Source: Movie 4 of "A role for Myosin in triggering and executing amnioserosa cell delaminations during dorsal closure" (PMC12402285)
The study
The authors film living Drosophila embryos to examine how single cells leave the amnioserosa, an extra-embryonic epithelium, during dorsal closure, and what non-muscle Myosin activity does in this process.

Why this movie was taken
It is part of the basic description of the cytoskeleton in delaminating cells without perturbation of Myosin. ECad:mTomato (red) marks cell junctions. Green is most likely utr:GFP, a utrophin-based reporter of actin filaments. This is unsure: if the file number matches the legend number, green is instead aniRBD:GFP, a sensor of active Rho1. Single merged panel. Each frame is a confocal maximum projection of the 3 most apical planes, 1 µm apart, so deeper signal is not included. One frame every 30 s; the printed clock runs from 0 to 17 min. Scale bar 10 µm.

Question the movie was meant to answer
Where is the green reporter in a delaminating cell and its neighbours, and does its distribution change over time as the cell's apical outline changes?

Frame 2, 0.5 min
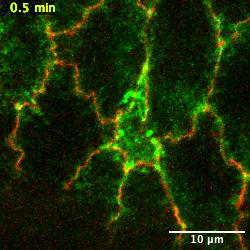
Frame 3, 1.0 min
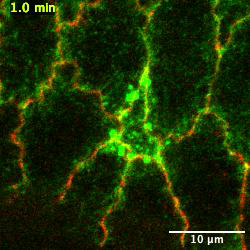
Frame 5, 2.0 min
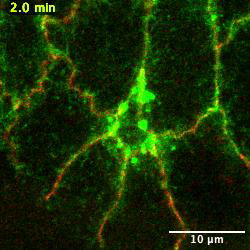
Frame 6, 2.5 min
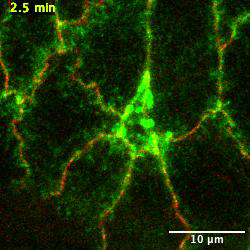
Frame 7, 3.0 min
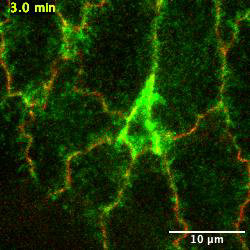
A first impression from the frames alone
A burst of rounded actin-rich bodies during the first fast shrinkage, absent in this form at final closure. Seen: between 0.5 and 2.5 min the granular medial network gives way to bright, smooth-edged rounded bodies of about 1 µm or slightly larger. Some overlap the ECad:mTomato line and neighbours. One on the side edge lasts minutes, and by 3.0-4.0 min they have been replaced by continuous bands. The later condensation (10.5-12.0 min) gives coarse clumps but no comparable necklace of round bodies. Inference: rapid apical loss may force excess apical membrane into actin-coated blebs or folds, which then flatten into the marginal cortex. Actomyosin foci of the leaving cell or its neighbours are the alternative. If they are membrane, the early phase includes a membrane-storage step that an actin reporter alone would read as cortical condensation.

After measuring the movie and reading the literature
Actin dots before ring formation: already reported
As one dying cell in the fly embryo's temporary back covering rapidly shrinks its surface, bright rounded actin dots appear around its edge and are replaced by a continuous band; the source paper already shows these dots in this same cell, places them just below the surface, and proposes that they seed the actin ring.

Not tested, and needed for the first reader's interpretation: membrane shape, ownership of each body, and whether the bodies hold excess surface. These movies carry no membrane marker with actin and no z-stacks.

What is seen, in the one actin-labelled cell available: its apical outline falls from about 44 to 15 µm² in 3.5 min. Meanwhile bright rounded bodies lie along its margin, and by 3.5-4 min continuous bands have replaced them. They are not noise. Isolated bodies have smooth profiles, 0.5-0.9 µm wide in 8 of 8, slightly smaller than first described. One can be followed for about 2 min, with inferred linking. Off the E-cadherin line, frames 1-5 give 10 hits near the leaving cell and 2 elsewhere; the next six frames give none nearby. Against a clean early burst: bodies are present in frame 1, the same detector finds about one hit per frame elsewhere later on, and looser counts separate the phases poorly. Late frames have a ring and one clump, but no necklace.

What are they? The bright bodies saturate, so a hollow bleb and a solid focus would look alike; a faint red outline is probably compression. The projection discards depth, but the source paper's Fig. 1F-H restores it for this same cell: the necklace lies 1 µm below E-cadherin, and bands appear at junction level 3 min later. The text reports this sequence, citing 10 actin-labelled cells from 3 embryos, and proposes ring nucleation. Overlap with the junction line is what projecting subapical puncta would give (inference). An apical membrane store is disfavoured by that depth; bodies outside the outline keep lateral blebs or neighbour actin open.

Do they repeat? Two of two unperturbed movies with other reporters show bodies at a leaving cell, but late, not early: Myosin dots, rings and an arc, which the paper calls later and deeper puncta, and Rho-sensor clumps lasting to closure. The Rho-sensor movie also has dots elsewhere from the start, and with perturbed Myosin they are widespread. So the early timing is seen only with actin, in one filmed cell.

The observation is confirmed and already published; Fig. S2, which shows it in more detail, could be read only as a legend. The cause is untested: nucleation is the authors' proposal, membrane storage the first reader's. Five searches showed no paper making the membrane claim for this tissue, which is weak evidence. Interest is low.

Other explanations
1. Blebs or actin-coated membrane folds of any kind, about 22%. For: smooth round shape, bodies outside the outline, apoptotic cell; in the 1 Myosin movie, frames 31-34 and 40 show dots, rings and an arc enclosing a rounded area. Against an APICAL store: the necklace is in the plane 1 µm below ECad. Rim test not possible because of saturation. Lateral or subapical blebs remain open.
2. Actin on endocytic vesicles or macropinosomes, about 7%. For: Rab5DN reduces delaminations. Against: nothing direct; no vesicle marker.
3. Neighbour-cell foci, about 5% for most bodies, higher for those outside the outline. For: these overlie neighbours. Against: in frames 1-5 there are 10 off-ECad hits near the leaving cell and 2 elsewhere. Not tested by mosaic labelling.
4. Pure imaging artefact, below 1%: smooth multi-pixel profiles, persistence, and a published single-plane panel.

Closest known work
PMC12402285 (opened, source): same cell, puncta, timing and fate; only the interpretation differs (nucleation sites, not membrane). Nothing observational is left as new.
PMC7810754 (opened by passages): apoptotic extrusion; actin cables start discontinuous and become uniform. Differs: actin is in neighbours, and no round puncta in the passages read.
PMC3077405 (opened by passages): Rab5DN alters amnioserosa cells and actin; no delamination puncta in the passages read.
PMC3753550 (abstract only): apical flattening by tubular endocytosis, not a dying cell.
PMC4807848 (abstract only): excess surface stored in bleb-like protrusions in rounding cells; same idea as the first reader's, other cells.

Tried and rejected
Whole-frame LoG count did not isolate the burst (28-41 per frame early, 20-33 in most later frames): it counts junction texture. A looser surround test gave 16, 17, 9, 9, 9 in frames 1-5, then 2-8, but includes junction pieces. The strict off-ECad count separates early from late near the cell, with small numbers and hits elsewhere later. Rim-versus-centre test for blebs abandoned because of saturation; red outline rejected as likely compression. Apoliner movie, hoped for as a membrane check, lacks resolution. Watershed areas from frame 9 on are unreliable, as the outline leaves the tapering tip. No quantitative image registration to Fig. 1 was made.

